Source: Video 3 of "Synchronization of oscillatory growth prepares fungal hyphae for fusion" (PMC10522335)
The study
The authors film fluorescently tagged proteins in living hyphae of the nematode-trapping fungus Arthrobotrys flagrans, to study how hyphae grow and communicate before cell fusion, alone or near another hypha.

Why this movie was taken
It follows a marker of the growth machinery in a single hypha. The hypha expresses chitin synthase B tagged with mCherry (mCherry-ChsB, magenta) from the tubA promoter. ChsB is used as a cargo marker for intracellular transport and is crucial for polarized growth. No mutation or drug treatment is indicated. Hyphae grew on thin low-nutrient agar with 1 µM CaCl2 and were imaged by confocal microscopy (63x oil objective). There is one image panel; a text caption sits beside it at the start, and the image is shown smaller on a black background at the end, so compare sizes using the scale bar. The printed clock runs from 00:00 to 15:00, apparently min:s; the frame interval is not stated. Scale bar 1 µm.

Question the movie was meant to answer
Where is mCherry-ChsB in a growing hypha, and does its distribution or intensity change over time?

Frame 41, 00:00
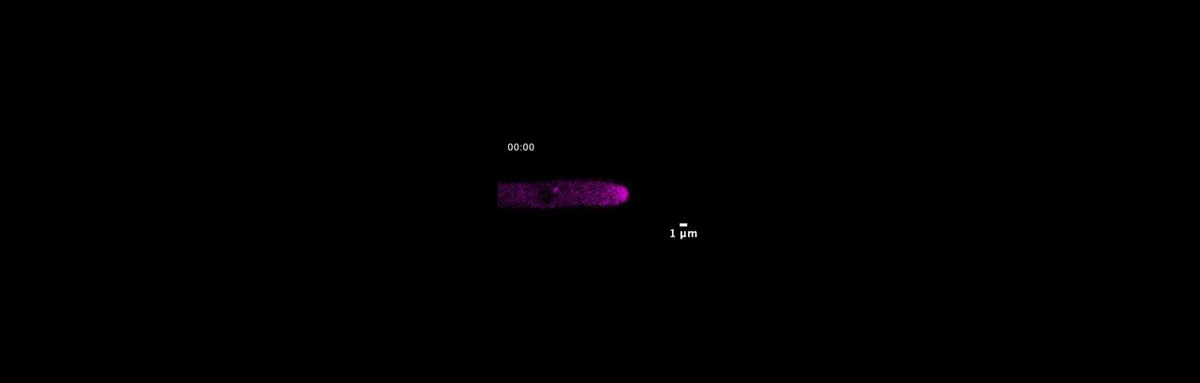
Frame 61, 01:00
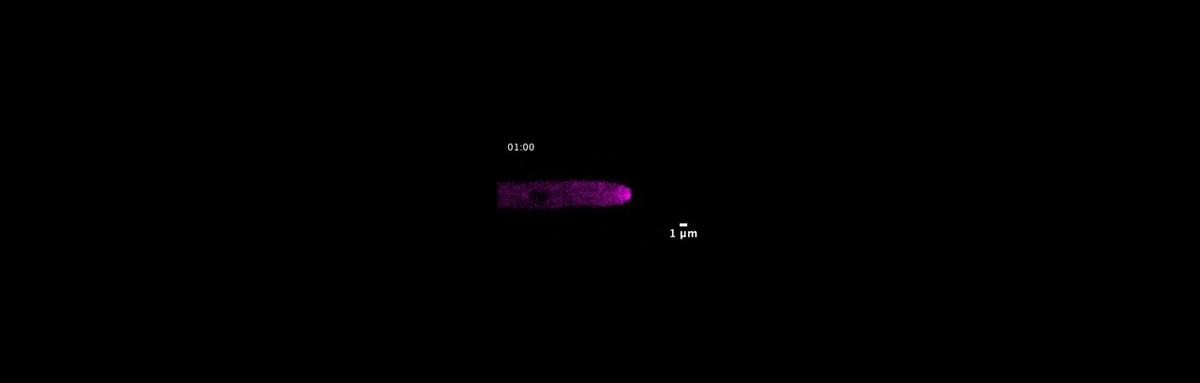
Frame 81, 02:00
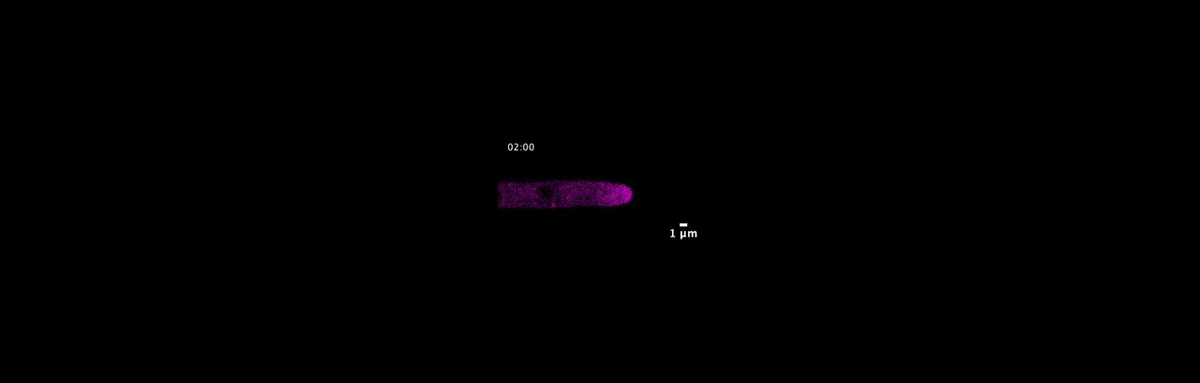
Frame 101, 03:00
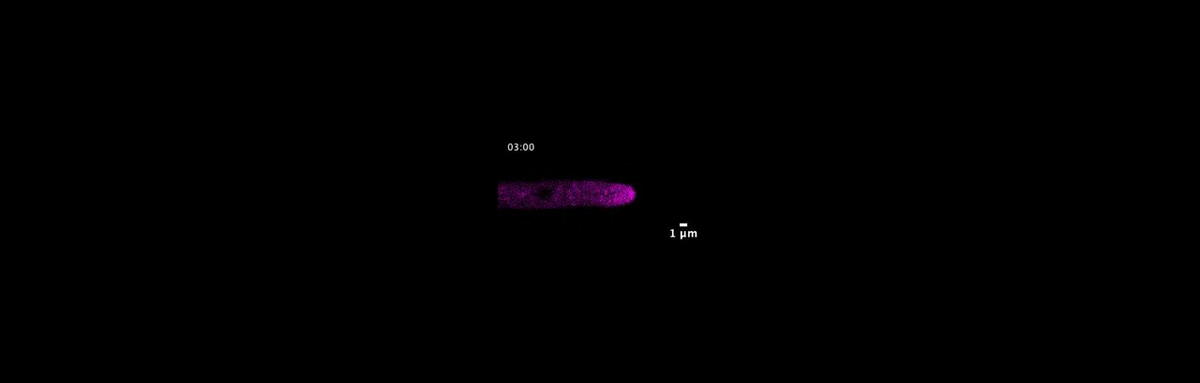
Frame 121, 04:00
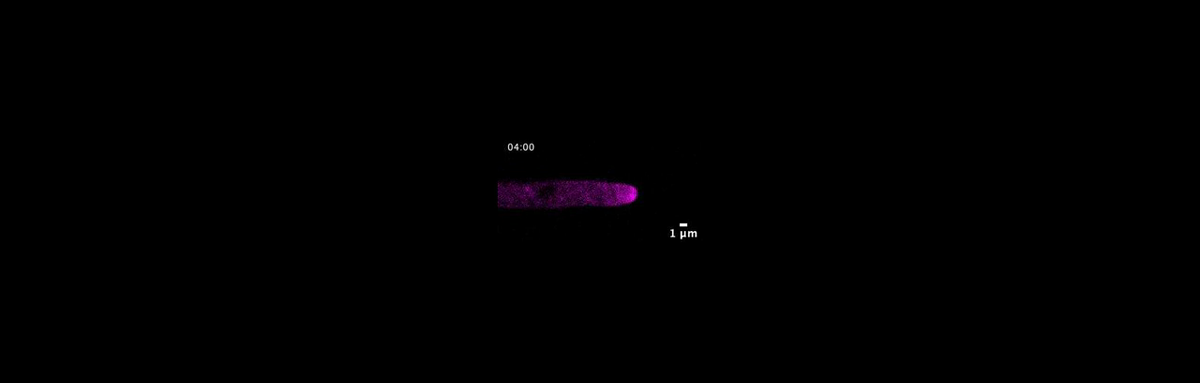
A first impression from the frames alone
A lone hypha repeatedly focuses and loosens its tip ChsB store, about every 2-2.5 minutes. Frames show mCherry-ChsB compact near 01:00, 05:00, 07:00-07:30, 12:00 and 14:00-14:30, with weaker maxima at 02:30 and 09:30. It is diffuse near 02:00, 03:30, 06:00, 08:30, 10:30, 13:00 and 15:00. The shaft signal does not vary in step, so bleaching or a general brightness change explains it poorly. No partner hypha is visible, so the cycle probably does not need a nearby partner. Pulsed calcium influx coordinating actin and exocytosis is known from other polarised fungi and could be the driver, but nothing here reports calcium. Seven maxima in one cell sampled every 30 s suggest a rhythm without proving it.

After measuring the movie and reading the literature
Lone fungal tip repeatedly gathers chitin synthase
In one growing fungal thread with no neighbour in view, a cell-wall-building enzyme gathers at the tip and disperses seven times in 15 minutes, as the source paper itself reports and plots for this same thread.

Chitin synthase B is carried to the growing apex of A. flagrans hyphae. The first reader saw its tip store tighten and loosen about every 2-2.5 minutes in a hypha with no partner in view. What could not be tested comes first: no movie opened has an inert reference in the same hypha, fast sampling of a lone hypha, or a calcium reporter in a lone hypha. Focus control, strict rhythm and calcium drive are therefore open here.

The observation itself holds. In 31 images taken 30 s apart, the apex of this one hypha brightens seven times, at 1, 2.5, 5, 7, 9.5, 12 and 14 min, on average 130 s apart. The gain lies in the last 2 um or so, with a slight loss 3-4 um back, and the shaft does not follow (r = -0.14). Both halves of the measured spot agree (r = 0.79). Bleaching, saturation and splicing do not explain it.

The word rhythm is weaker. A 133 s spectral peak beats correlated noise in small apex boxes (P = 0.018-0.05) but not in larger ones (P = 0.09-0.38), nor in the tip-to-shaft ratio (P = 0.23) or compactness (P = 0.22). A second lone hypha also gathers and loses ChsB, but with a 238 s spectral peak and irregular intervals, at or short of significance. In an interacting pair sampled every 6.8 s, both tips peak at 98 s, above correlated noise in one of two. RimA, another tip marker, shows no peak.

The best reading is repeated accumulation and dispersal of ChsB at the apex, seen in two of two lone hyphae examined. A period near two minutes rests mainly on the paper's seven hyphae. That the signal is vesicles, that dispersal is secretion, and that calcium drives it are inferences for this hypha. Focus change is weakened, not excluded, by the steady shaft and by the projection stated in the legend.

None of this is new. The paper cites Video 3 for a 125 +/- 37 s oscillation, shows this hypha and plots the same peaks in Fig. 1b,c, names the behaviour a monologue, shows ChsB in interacting hyphae, and reports loss of obvious oscillation and of calcium pulses in EGTA. A Botrytis study reports similar chitin synthase pulses with a z-stack control. A hint that elongation precedes the ChsB maximum is probably an edge-measurement bias.

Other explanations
1) Focus or z movement (about 8%). For: no inert reference. Against: shaft does not follow (r = -0.14); signal is lost slightly at 3-4 um as it rises at the apex; legend calls this sequence a maximum-intensity projection. RimA lacking a peak is in another hypha and is only weak evidence. 2) Real but irregular fluctuation that 30 s sampling makes look rhythmic (about 20-25%). For: P values of 0.09-0.38 for larger boxes, ratio and compactness; irregular Video 4 (56-255 s intervals). Against: small-box P = 0.018-0.05; finely sampled tip T1; published 7-hypha mean. 3) Bleaching, saturation, splice (about 1%). 4) Shot noise (about 1%; halves r = 0.79).

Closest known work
Nearest: PMC10522335 (source; opened), the same hypha, same peaks; nothing is left as new in the observation. PMC12704382 (opened): Botrytis cinerea class III chitin synthase-GFP, periodic apical pulses, mean 45.6 s (n = 7), with Fourier analysis and z-stack control; differs in species and shorter period. PMC4860496 (opened): A. nidulans actin cables; mentions unpublished calcium oscillations and cites pulsed growth; no ChsB cycle in the passages read. Takeshita 2017 and Kurian 2022 are cited by the source; not opened.

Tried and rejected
Strict periodicity from this movie alone: not secure. Growth-to-ChsB lag: confounded. Video 4 SofT-ChsB agreement at the tip is not only a shared-mask effect: r = 0.67 shared, 0.61-0.66 own masks. Video 4 is also the closest to a failed repeat for the period. Video 11 ChsB-R-GECO correlation (r = 0.6-0.7): some green is present in the calcium panel (99th percentile 60), so display crosstalk is not excluded. Video 11 period is from the first 130 images after high-pass filtering. Bleaching, saturation, splice and shot noise rejected. Checks ended in errors after printing the values quoted; the edge analysis was rerun.

